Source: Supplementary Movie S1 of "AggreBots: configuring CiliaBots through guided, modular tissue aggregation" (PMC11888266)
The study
The authors grow CiliaBots, small spheroids made from human airway basal stem cells that differentiate without extracellular matrix support so that their motile cilia face outward. They explore ways of combining spheroids to obtain tissues of different shapes, and measure how these tissues move.

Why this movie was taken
It belongs to a first test in which fully differentiated CiliaBots, already bearing cilia on their outer surface, were brought together to see whether they could be merged into non-spherical tissues. The single panel shows two CiliaBots in transmitted light (greyscale, no fluorescent marker). The cells are presumably from non-diseased donors, but this is not stated for this movie. The printed scale bar appears to read 275 µm. No clock is printed, and the frame interval and total duration are not given; the file has 909 frames.

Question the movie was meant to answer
How do two mature CiliaBots behave when placed near each other, and what happens to the contact between them over time?

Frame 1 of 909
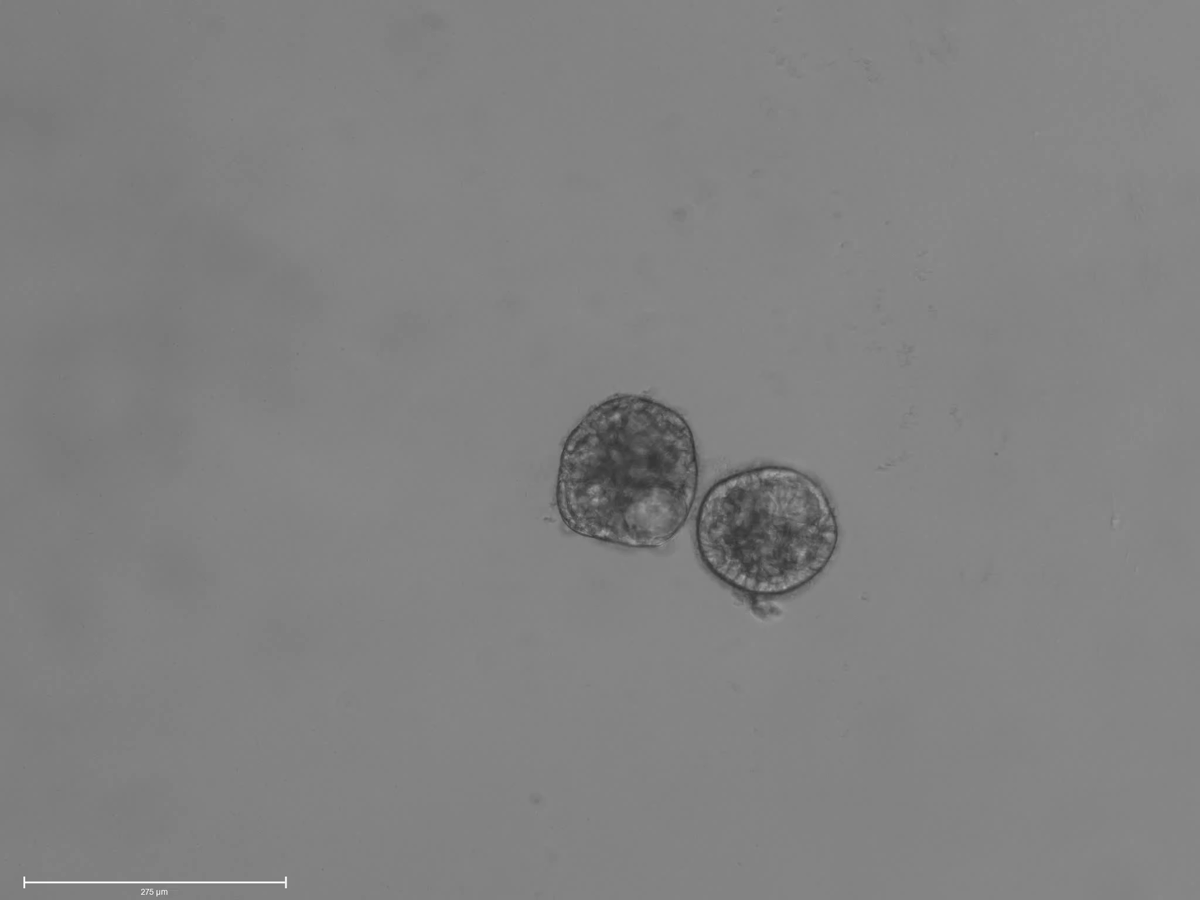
Each CiliaBot is a ball of human airway epithelium turned inside out relative to the airway: without surrounding matrix, the basal stem cells differentiate with their apical faces toward the medium. In airway epithelium, multiciliated cells carry hundreds of dynein-driven cilia each. On a free-floating spheroid, their beating pushes fluid along the surface and the tissue moves in response, its path set by how the ciliated patches are distributed and oriented.

These two spheroids, each roughly 130–160 µm across, already look mature. The rounder one has a radially striped rim, consistent with tall columnar cells packed side by side, around a dense core; its neighbour is slightly flattened on one side and holds a pale rounded region, probably a fluid-filled cavity. A faint fuzzy fringe along both outlines fits a ciliary coat, though single cilia are not resolved, and the clump on the rounder one is probably mucus or shed cells.

The test is whether such finished epithelia can merge. Fusion would need cell–cell junctions to form across two apical surfaces, which normally resist adhesion and here also beat. For now the spheroids sit almost touching, each with its own unbroken boundary and no shared tissue; one still frame cannot show beating or attachment.

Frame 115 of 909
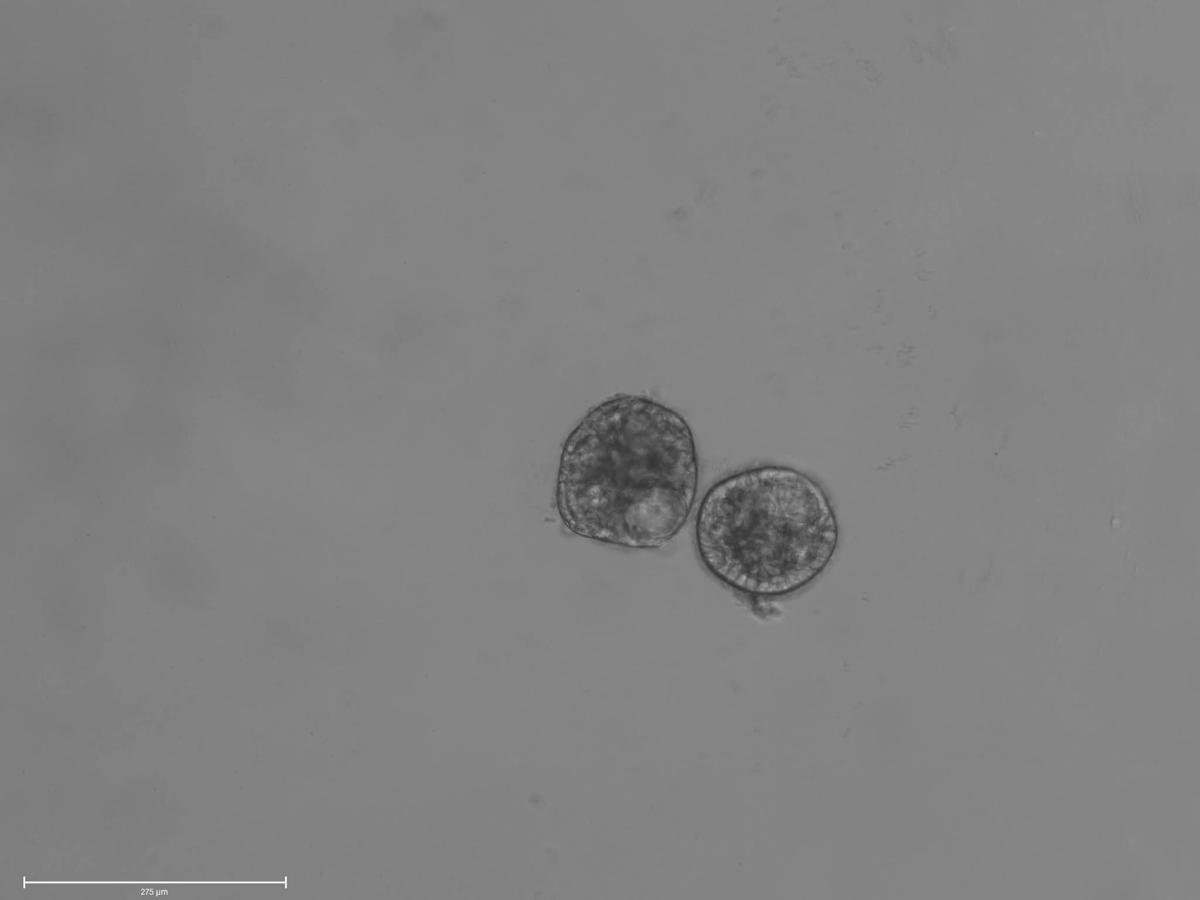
The two CiliaBots are pumping fluid although neither travels. A small particle leaves the cavity-bearing spheroid's flank opposite the neighbour and is carried some 30 µm outward, fastest near the tissue and slower farther out, while specks on the dish hold still. Flow that weakens away from a surface points to cilia on that surface driving it. Several spots in both fringes also flicker rhythmically, each at its own steady rate, as independently beating patches would; single cilia remain unresolved.

The bodies shift by less than a micrometre and neither rolls, so the patches' pushes probably cancel or are resisted by mucus or the dish. Healthy airway spheroids can beat without rotating (PMC5364668). Both tissues tremble by about 0.2 µm, together along the line joining them but independently across it. They therefore press or drag on each other through the near-contact, yet are not held sideways.

Each epithelium keeps its own edge, with no bridge or widening contact. The lack of fusion says little yet, since junction building and tissue rounding generally take hours, and a visible beat rhythm suggests images fractions of a second apart.

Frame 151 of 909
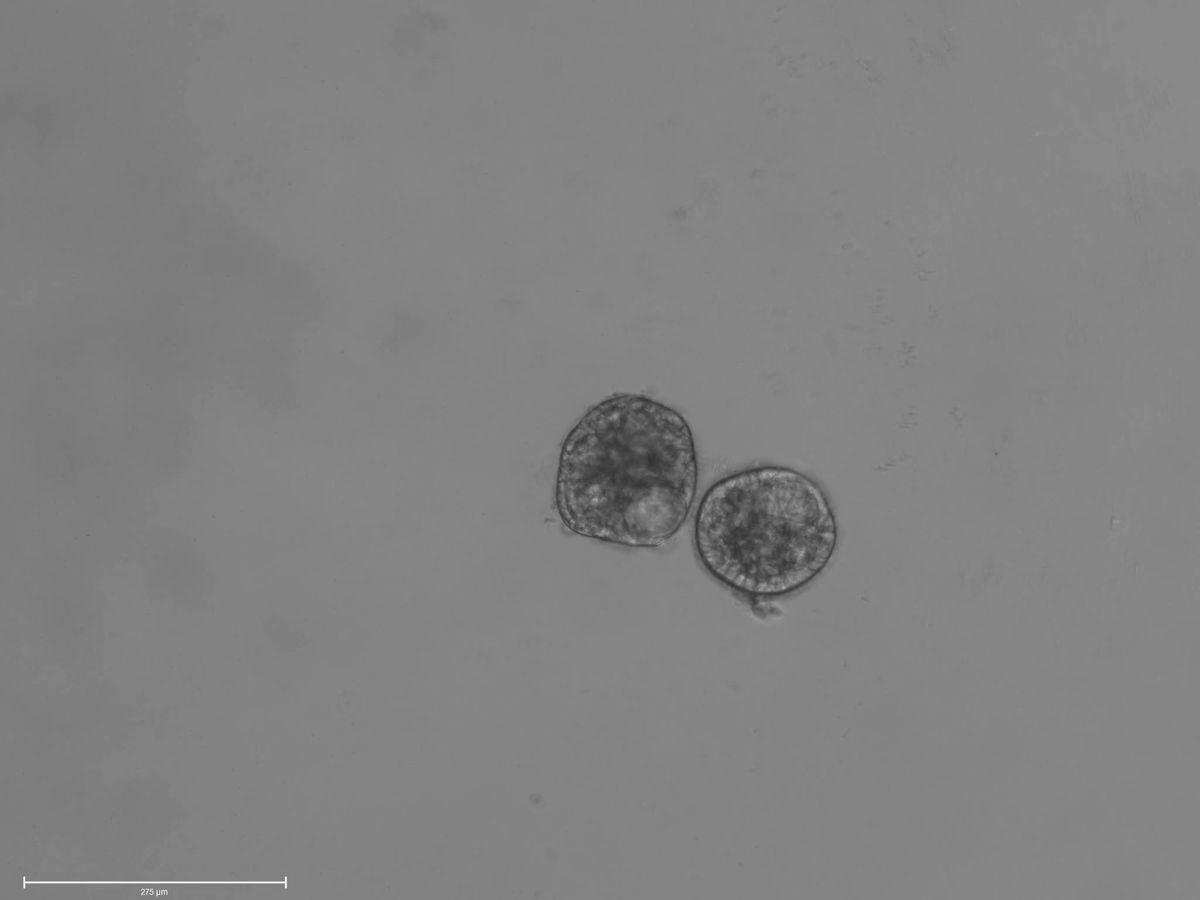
The two CiliaBots keep stirring the medium beside each other and have not begun to merge. The particles already leaving the cavity-bearing spheroid's far flank continue outward and slow down as they go, so its ciliary surface is still pumping; specks fixed to the dish hold their positions. The beating spots in the fringes persist at their own rates.

The rounder spheroid shifts by just under a micrometre toward its neighbour, and the cavity-bearing one moves about a micrometre toward its tufted end. The separation of the two edges stays near 11 µm, so these are not attraction or adhesion: the surfaces slip slightly past each other. Neither epithelium bulges or flattens toward the other, so nothing shows cells spreading across the gap. That fits two sealed, outward-facing, beating apical surfaces offering little to adhere to, but it may equally be too early for junctions to form.

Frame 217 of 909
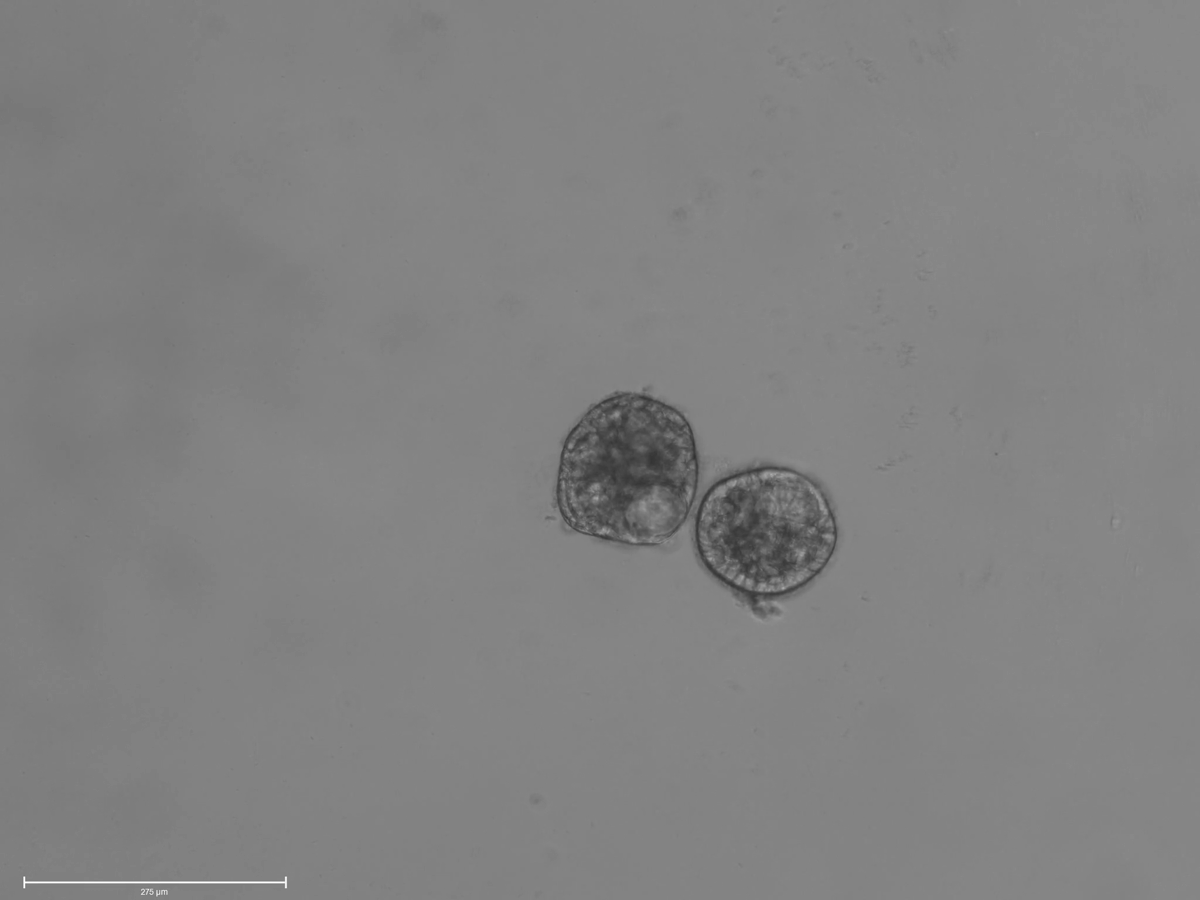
The two CiliaBots begin to slide past each other while remaining separate tissues. The cavity-bearing spheroid shifts a little over a micrometre toward its tufted end and the rounder one does not follow, so their relative sideways displacement reaches about 2 µm, while the gap between the two edges stays near 11 µm. A tissue bonded to its neighbour would be expected to pull it along, so the near-contact appears free to slip. The specks on the dish hold still, and the rounder spheroid turns by less than a degree.

Unbalanced ciliary force is a probable cause, because fringe patches on both bodies keep their rhythmic flicker and particles are still carried away from the cavity-bearing spheroid. Recoil or fluid drag could add to it. Small tufts at that spheroid's top also change outline, as loose mucus or debris would in such a flow.

Both epithelia keep their curvature and their own edge. Cells have not visibly spread across the near-contact or begun to pull the two surfaces into a shared one.

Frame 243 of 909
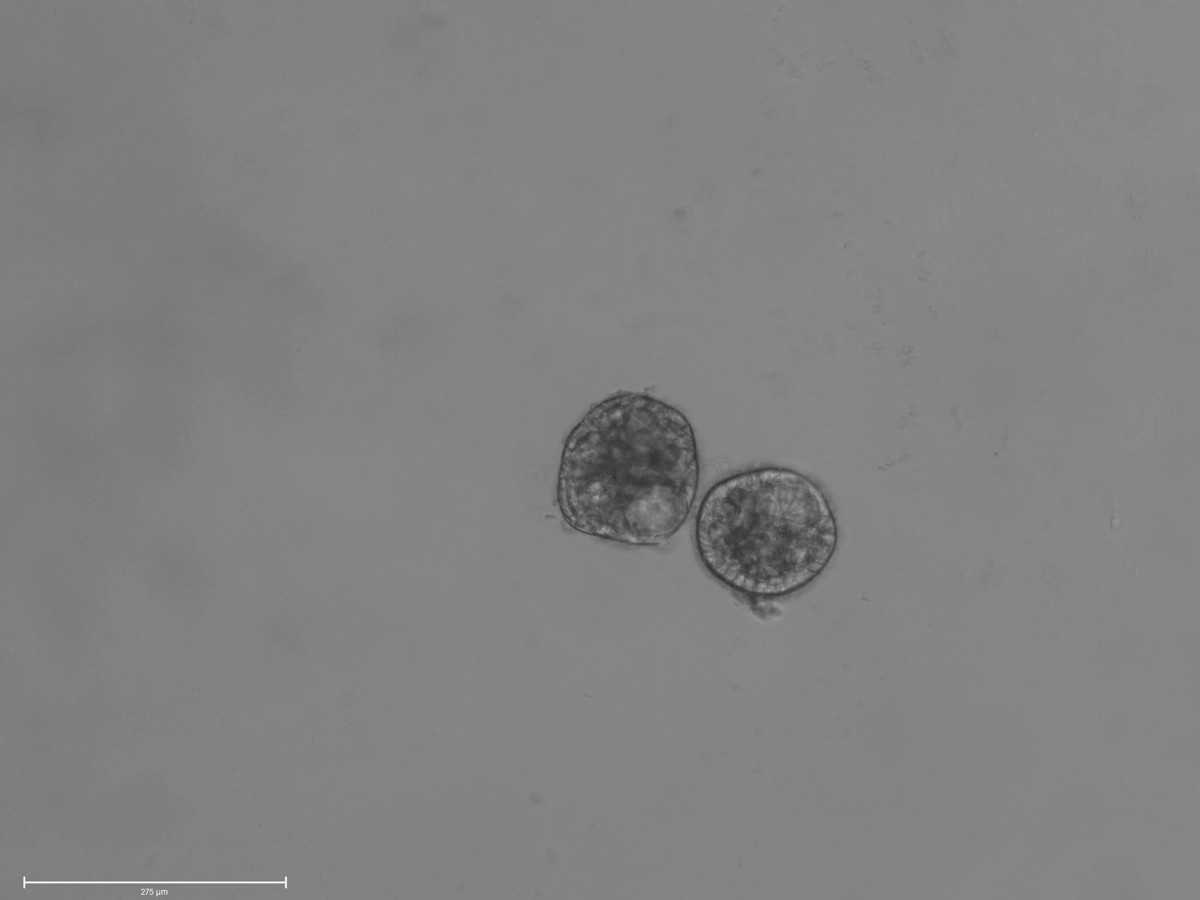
The cavity-bearing CiliaBot keeps sliding along its neighbour. It moves another 1.3 µm or so, again mainly toward its tufted end, and turns by about half a degree, while the rounder one shifts only about 0.3 µm. The movement therefore continues in one direction, which fits a small sustained ciliary push better than an isolated nudge, although flow could carry the tissue passively.

The two edges stay about 11 µm apart during this slip, so the bodies move past each other without separating or closing in. The loose tufts at the spheroid's top keep changing outline, and particles farther out still drift away from its outer flank, as expected in fluid stirred by active cilia. At the near-contact, both epithelia keep their own curved edges, and no cells visibly spread or remodel there.

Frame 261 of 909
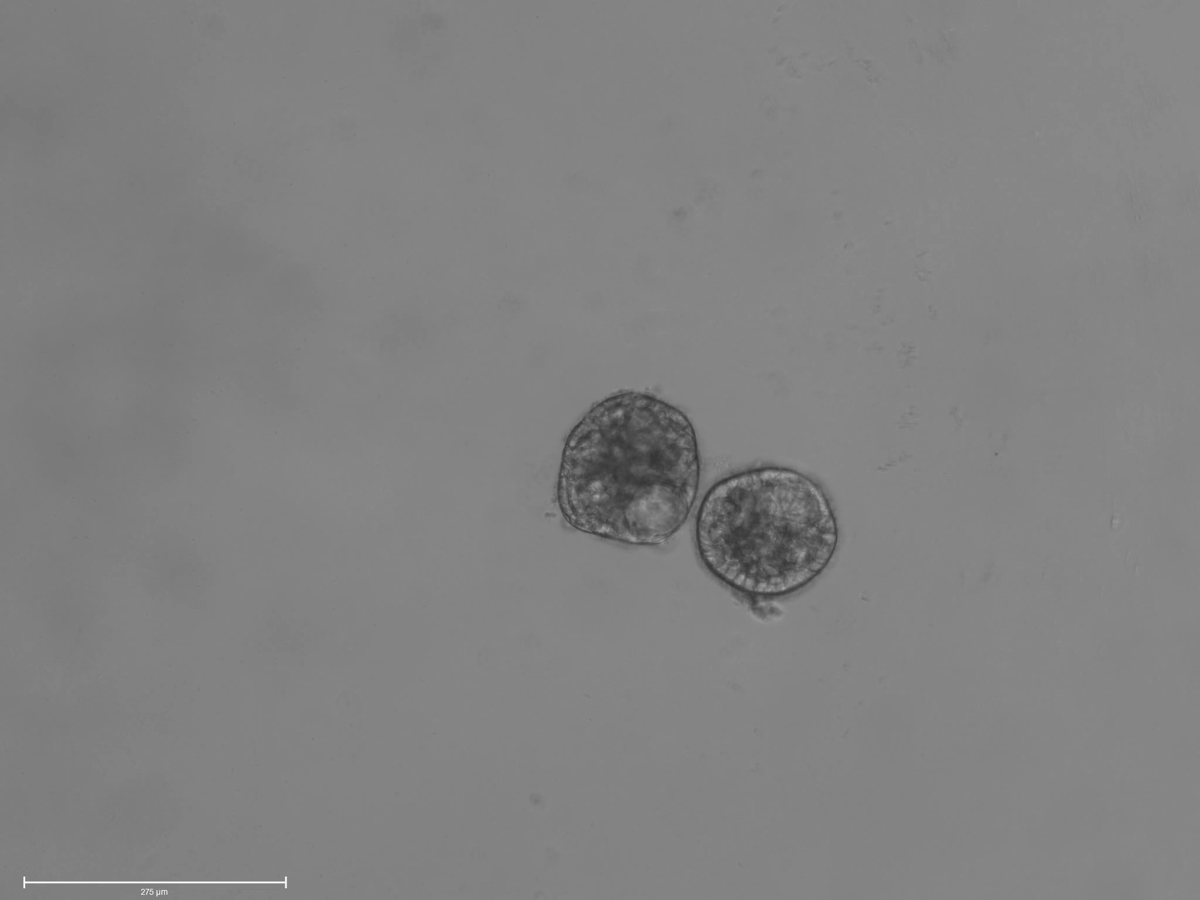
The cavity-bearing CiliaBot moves a little farther along its neighbour, by just under a micrometre, and turns by nearly a degree, while the rounder one stays within about half a micrometre. Over the recent run of frames it has crept about 4 µm toward its tufted end, small beside its diameter but in one direction, so its forces are not fully balanced. That fits weak net ciliary thrust and torque, though drag from the surrounding flow could contribute.

At the near-contact, both epithelia keep their own curved edges about 11 µm apart. In fusing spheroids generally, cell adhesion and tissue tension widen the contact into a neck, and none appears here. The bodies still tremble together along the line joining them, which shows that they push or drag on each other, but their sideways slip shows no firm bond.

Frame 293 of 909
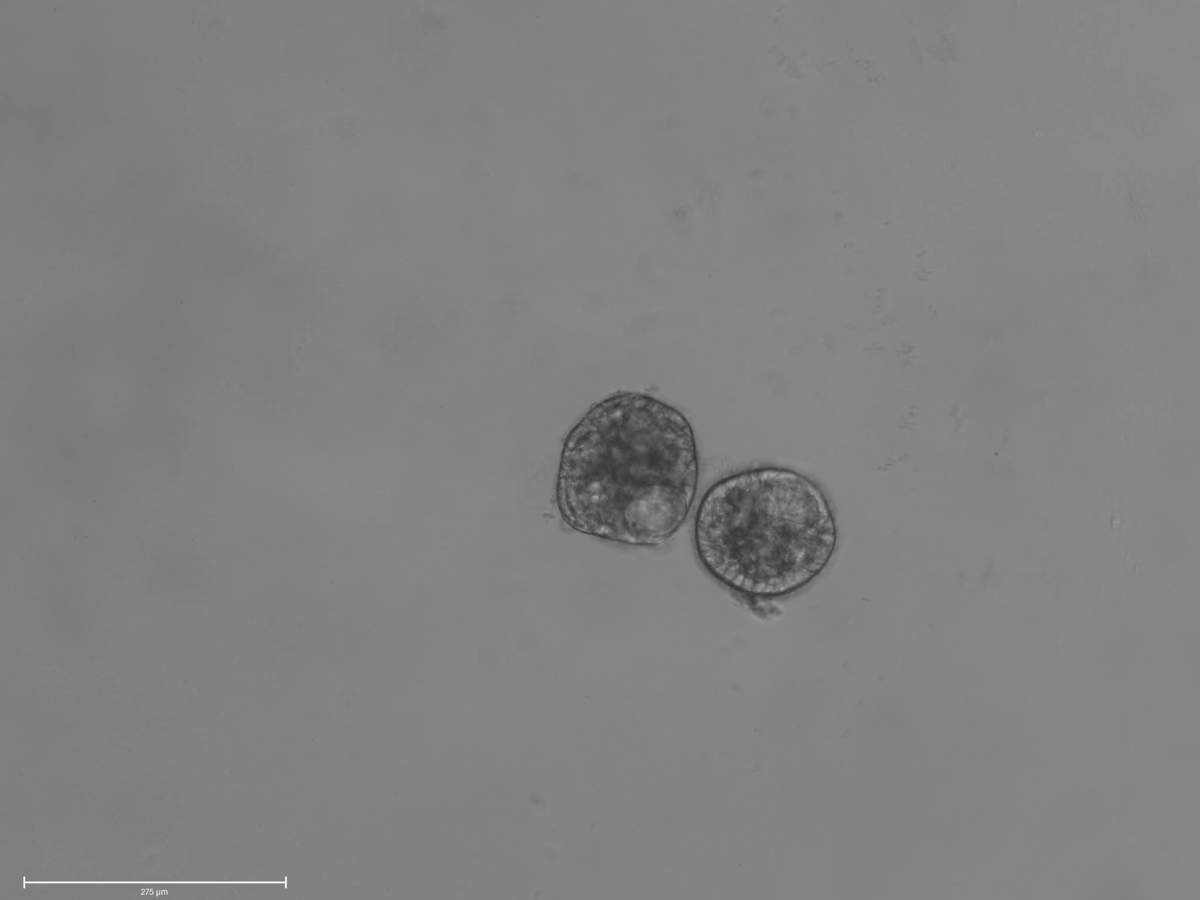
The two CiliaBots shift together, each by just under a micrometre, toward the cavity-bearing one's far side, while the specks around them hold still. The cavity-bearing spheroid thereby gives back a little of its earlier creep toward the tufted end. Because the bodies also tremble in step along the line joining them, the push passes from one to the other. Touching ciliary coats, mucus, or fluid squeezed between them could transmit it, and junctions are not needed.

The clump on the rounder spheroid barely follows its body. It may be loosely attached or resting on the dish, and could act as a tether, though the difference is too small to show this.

Each epithelium keeps its own curved edge at the near-contact, and no neck forms. The pair is thus mechanically coupled along its axis without visible merging.

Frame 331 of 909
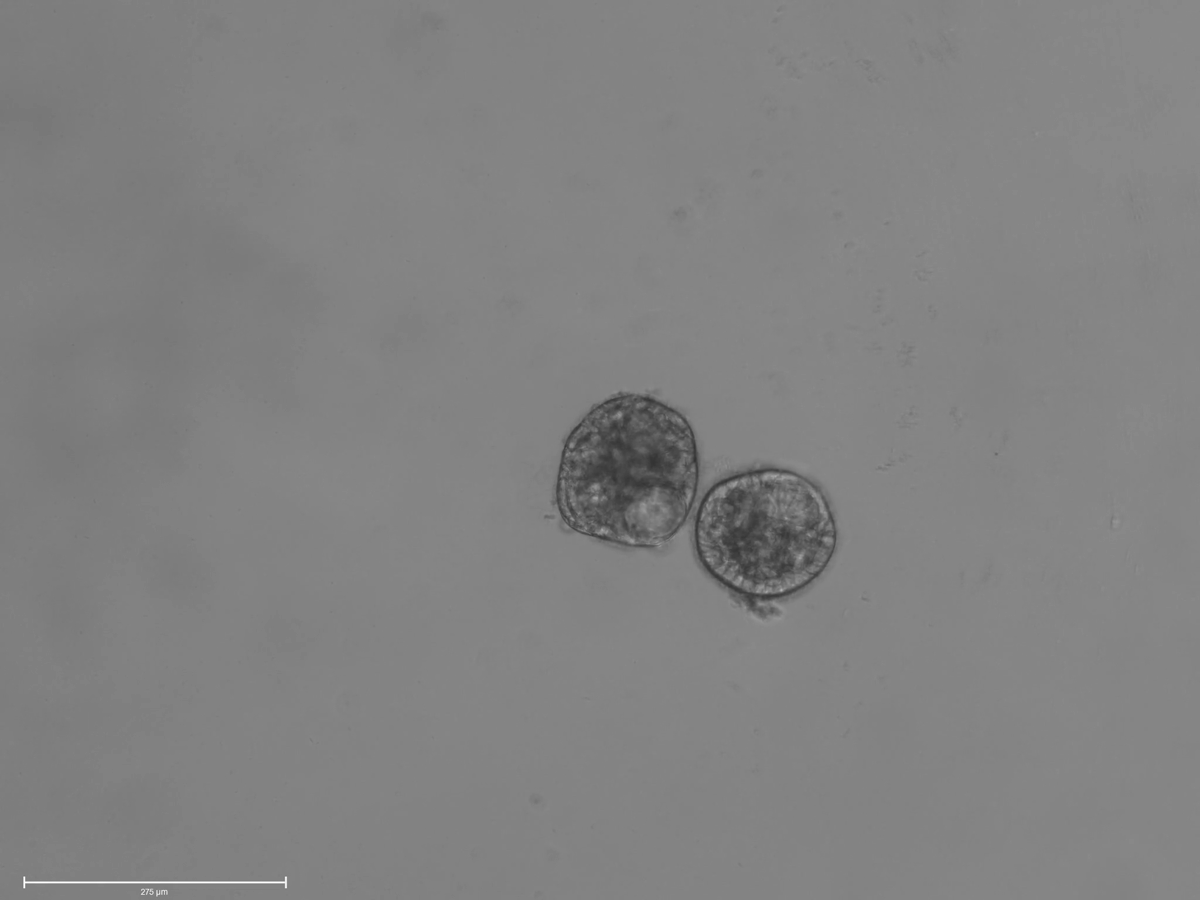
The two CiliaBots move together by about 1–1.5 µm toward the side of the rounder one that bears the clump. Both turn by half a degree or so in the same sense, while the surrounding specks stay put. The rounder body closes in on its clump, whose free end moves only about half as far, so the clump is either loosely linked to the epithelium or held by the dish.

The rounder spheroid's outer flank now also shows inflow. A particle in the medium drifts toward its surface, while others have left the cavity-bearing spheroid's far flank. Fluid drawn in at one end of the pair and driven off at the other is what ciliary pumping would produce, and its reaction could move the bodies.

The near-contact has not widened, and each epithelium keeps its own curved edge, so no remodelling into a shared tissue is visible.

